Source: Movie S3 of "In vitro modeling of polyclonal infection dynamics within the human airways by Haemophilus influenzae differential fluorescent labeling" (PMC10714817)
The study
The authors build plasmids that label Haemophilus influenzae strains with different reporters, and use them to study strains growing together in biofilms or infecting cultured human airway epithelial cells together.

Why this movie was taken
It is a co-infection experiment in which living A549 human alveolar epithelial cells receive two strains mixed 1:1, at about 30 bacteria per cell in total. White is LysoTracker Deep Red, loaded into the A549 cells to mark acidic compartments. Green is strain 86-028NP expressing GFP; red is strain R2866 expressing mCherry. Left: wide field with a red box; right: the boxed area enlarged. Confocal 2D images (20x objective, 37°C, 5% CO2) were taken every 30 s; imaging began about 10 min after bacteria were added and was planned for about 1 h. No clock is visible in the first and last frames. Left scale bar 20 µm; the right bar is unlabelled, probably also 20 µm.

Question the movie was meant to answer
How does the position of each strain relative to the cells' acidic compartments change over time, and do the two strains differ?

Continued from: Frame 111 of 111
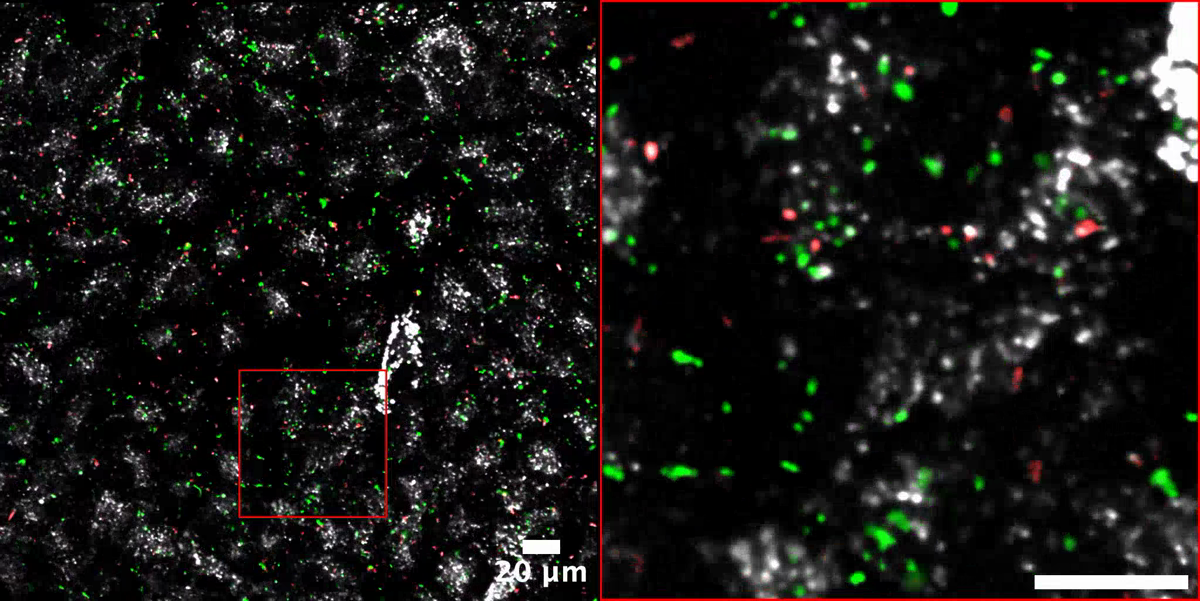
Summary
A549 cells act here as a moving landscape of acidic organelles beneath a surface that two *H. influenzae* strains colonise from the medium. At about 10 min after addition, bacteria are sparse and scattered around cells whose late endosomes and lysosomes (LysoTracker) cluster near nuclei. By about 26 min (frame 34), both strains hold positions for minutes, many pivoting as if tethered, while organelles make and break contacts within 30 s to a few minutes. From about 20 to 50 min, 86-028NP also arrives as clumps; a floating cloud crosses part of the field around 37–40 min without an obvious large deposit. Across the wide field, detectable 86-028NP bodies roughly double (about 150 to 330) and R2866 bodies rise about fourfold (about 30 to 120) between first and last frames. Continued arrival and adhesion probably explain most of the increase, with some growth possibly contributing. LysoTracker brightness dims and recovers about every 15 min while bacterial counts keep climbing, and two companion movies cycle similarly, so this is probably focus, not changing acidity. Stable enclosure in acidic vacuoles was not demonstrated.

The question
Partly. More bacteria of both strains lie beside or over acidic compartments late in the movie (frames 1, 34, 67, 88, 111), but mainly because more bacteria are present. LysoTracker signal just around them stays near the field average: in the wide field about 1.3 falling to 1.1–1.2 times for 86-028NP, and 0.8 rising to 1.0 for R2866, against 2–3 times beside acidic spots themselves. The enlarged region shows small rises for both. Neither strain steadily gathers on acidic organelles, and the small differences depend on the region measured.

Most individual overlaps are temporary. An 86-028NP cell gains, then loses, LysoTracker signal (frames 76–88); the lower-cell R2866 rod pivots on and off acidic organelles that hardly move (frames 34–80). The longest credible association is an 86-028NP cell within the upper cell's cluster (frames 57–104). I see no convincing strain difference. R2866 rises proportionally more here, but when each strain was imaged alone 86-028NP rose at least as much. Without membrane labelling or z-stacks, overlap cannot separate entry from adhesion above an organelle.

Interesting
1. Acidic organelles repeatedly meet attached bacteria and seem to pass between neighbours (frames 98–111). This could be chance traffic, recruitment to adhesion sites, or the bacterium's own pivoting, as with the lower-cell rod. Confidence is high for the contacts, low for recruitment. Compare contact rates with randomised positions or inert beads, and add nocodazole to disrupt microtubules.

2. The strains share small sites, partly by rearrangement after arrival. On the upper-left cell, both strains sit near one edge from frame 1 and the site grows into a mixed cluster by frames 67–111; on the upper cell, an 86-028NP cell moves 5–6 µm to an R2866 group (frames 92–98), and a drifting clump catches on an attached 86-028NP cell (frames 67–70). Shared receptors, bacterial stickiness, type IV pili or crowding could explain this. In other work 86-028NP sticks to itself through the HMW1 adhesin and enters A549 cells in groups (PMC4849778). Confidence is moderate for co-location, low for cooperation. Compare single- and mixed-strain clustering at equal total dose, using adhesin and pilus mutants.

3. The brightest R2866 cells carry LysoTracker-channel signal whatever their position: one isolated cell from the first frame to the last, one body while drifting (frames 37–38), and isolated cells in the R2866-only movie. mCherry bleed-through is the simplest cause; dye uptake by damaged bacteria is possible, and a host vacuole cannot explain the drifting body. This would exaggerate R2866's apparent acidity. Confidence is high for the pattern, moderate for bleed-through. Image R2866 without LysoTracker, and add inside/outside antibody staining, a viability dye and bafilomycin.

